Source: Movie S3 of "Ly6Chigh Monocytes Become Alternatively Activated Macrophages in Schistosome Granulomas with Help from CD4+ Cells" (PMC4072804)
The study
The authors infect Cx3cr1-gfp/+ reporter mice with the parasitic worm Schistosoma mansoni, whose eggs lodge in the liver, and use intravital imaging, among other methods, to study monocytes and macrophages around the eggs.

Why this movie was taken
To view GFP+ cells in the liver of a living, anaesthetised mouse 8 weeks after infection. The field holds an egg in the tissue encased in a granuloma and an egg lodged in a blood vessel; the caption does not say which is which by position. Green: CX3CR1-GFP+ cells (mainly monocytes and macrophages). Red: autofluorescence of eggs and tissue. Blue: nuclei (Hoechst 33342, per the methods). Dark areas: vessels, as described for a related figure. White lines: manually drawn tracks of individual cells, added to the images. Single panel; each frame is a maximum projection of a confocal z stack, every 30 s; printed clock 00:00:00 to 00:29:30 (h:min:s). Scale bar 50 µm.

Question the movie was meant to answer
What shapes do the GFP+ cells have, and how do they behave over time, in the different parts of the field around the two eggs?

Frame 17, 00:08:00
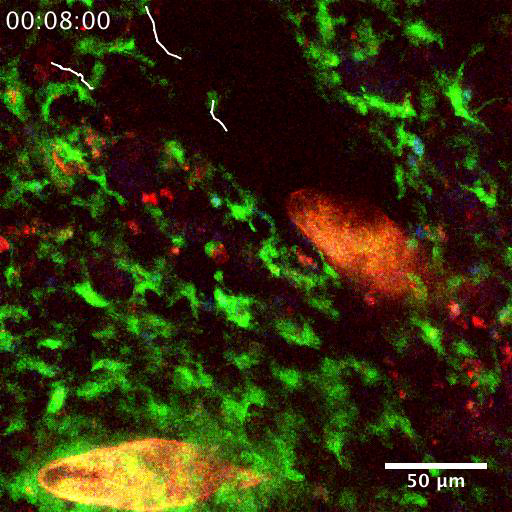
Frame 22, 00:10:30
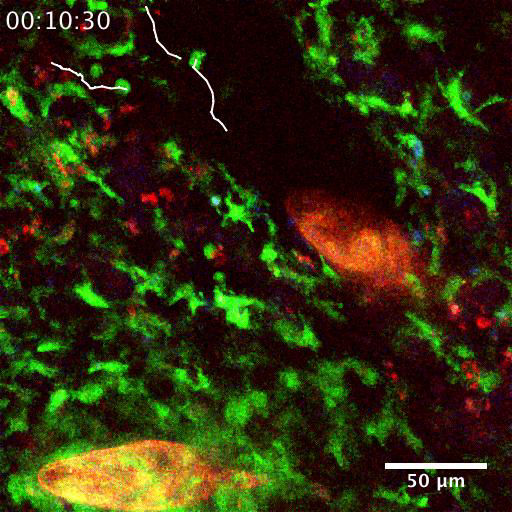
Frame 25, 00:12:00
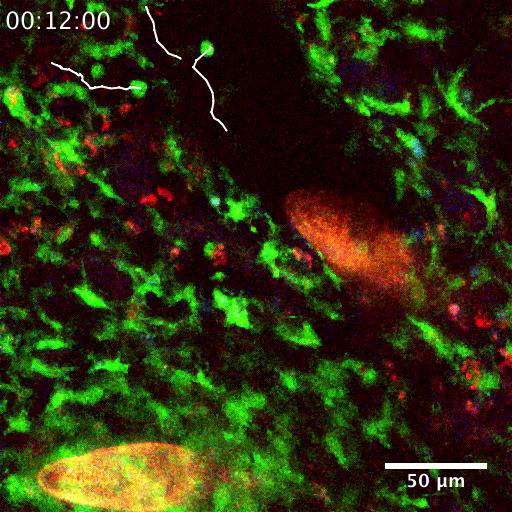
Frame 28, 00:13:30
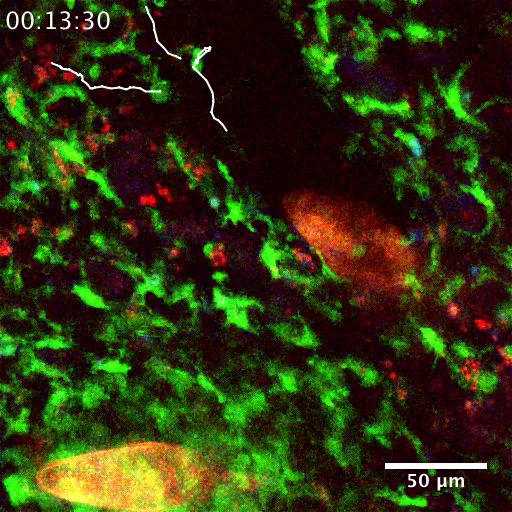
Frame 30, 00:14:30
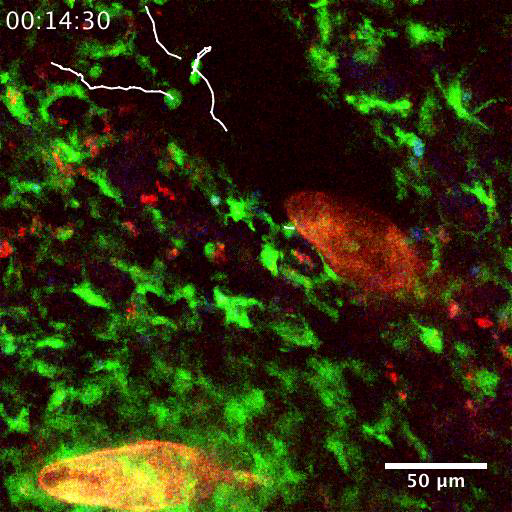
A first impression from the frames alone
An intravascular crawler switches from travel to a short shuttle and then parks at one site for over 13 minutes. Seen: the cell travels about 40 µm, turns sharply, retraces about 10 µm over the same short stretch, then stays compact at nearly one point from about 16:00 to the end. Other cells keep crawling during this time. Known: patrolling monocytes pause and reverse on endothelium. Inference: arrest this long at a revisited point suggests a local cue, such as activated endothelium, deposited egg antigen or a contact across the wall, rather than random pausing. It could also be a cell that is dying or becoming resident.

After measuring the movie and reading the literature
Crawling blood monocyte turns back and parks
One patrolling white blood cell in an infected mouse liver crawls about 35 µm, doubles back and then stays at one spot for at least 14 minutes; one cell in an uninfected liver and three near another egg stop at least as long, so the length of the stop does not by itself point to a special local signal.

The test that would settle the cause, an unbiased pause-time distribution plus markers of the vessel wall, could not be run on these movies. The behaviour itself is real, in one cell of seven tracked in Movie S3.

A round GFP+ cell appears in the dark vessel at frame 12, crawls at 7.9 µm/min to about (196,66) px, turns sharply, goes about 10 µm up and comes back along the same stretch by frame 30. From frame 31 to the end, 14.5 minutes, it stays within 2.6 µm of one point. Steps below 2 µm/min rise from 6% to 83%. A neighbouring crawler measured in the same way scores 0%.

Artefacts do not explain it. Sideways drift is under one pixel. Focus creeps and is reset between frames 46 and 47, but the cell is there on both sides. The green/red patch beside it is a separate object that leaves focus while the cell stays bright, and the spot was empty before the cell came.

The proposed inference was that so long a stop implies a local cue. One uninfected cell in Movie S2 stays within 4 µm for 14.5 minutes, as long as the target. Near the exposed egg in Movie S5, three travelling cells park for 25 to 33 frames. Length alone therefore does not show a cue. The counts also limit the opposite claim: only one of seven fitted uninfected cells stops this long, a second that I first counted fell to 7.5 minutes on direct fitting, and in Fig. 4F only one uninfected point lies above this cell's 48-51%. I do not claim that eggs have no effect. None of the cells I compared shows the whole travel, retrace and park sequence.

The paper already reports higher arrest near eggs lodged in vessels, cites this movie for it and suggests egg products or vascular damage. Fig. 4C draws this track with its terminal clump. Arrested CX3CR1+ cells in hepatic vessels are a named class in a later study, kidney monocytes dwell longer after a TLR7 signal, and switching between free and confined crawling is described in a review. What is left as new is one cell's sequence.

Why it stopped there is untested. Its return to within about 2 µm of its turning point is suggestive, but there is no wall marker, no z information and no view of what came next. I judge it known monocyte pausing or retention (about 75%), with a site-specific cue less likely (about 17%).

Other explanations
(1) A cue at this particular site (activated endothelium, egg antigen, contact across the wall), about 17%. For: it returns to within about 2 µm of its turning point; a wall patch is nearby; another tracked cell starts close by at f1; S2 cell B also lingers beside a fixed GFP+ element. Against: an equal stop in 1 uninfected cell; contact not shown, since the patch leaves focus while the cell stays bright; egg about 75 µm away; n = 1. Needed test (ICAM-1/VCAM-1/antigen stain, repeat arrests at the site): cannot be run here. (2) Dying cell or start of residency/extravasation, about 5%. For: it rounds up and stays to the end. Against: bright, compact, no blebbing resolved. Not excludable in 14.5 min. (3) Artefact: fixed element, cell swap or focus, about 3%. Against: followed frame by frame into a spot that was empty before, and it survives the f46/47 refocus.

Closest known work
Nearest is the source, PMC4072804 (passages and Figs 1, 3, 4 opened): same track drawn and arrest pooled; what is left is only the single-cell sequence. PMC10945343 (passages opened): mobile CX3CR1-GFP cells in liver vessels include a 'stable' arrested class (<2 µm/min) with arrest coefficients of 0.78 in oil-treated control and 0.63 in fibrotic liver; same organ and behaviour, fibrosis instead of eggs. PMC3898614 (passages opened): kidney Ly6C-low monocytes dwell 9 min on average, 2-3 fold longer after TLR7 agonist; dwell there is attachment time, other organ. PMC8485030 (passages opened): review, patrolling switches between free and confined crawling. PMC5742122: review, abstract only.

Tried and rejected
First threshold tracker jumped up to 4.8 µm because the overlay hides the cell; replaced by a masked disc fit. The automatic overlay dwell scan gave false dwells and is not used for counts. WITHDRAWN from my first draft: S2 cell B as a 13.5 min stop that ends by crawling off; the direct fit gives 7.5 min, and it overlaps a fixed GFP+ element already there at f2. Not counted: S2 cell D (12.5 min), where the fit moved to (175,28) and may have caught another object; S2 cell E, poor fit score; S5 (384,265), the same cell as S5 R2.

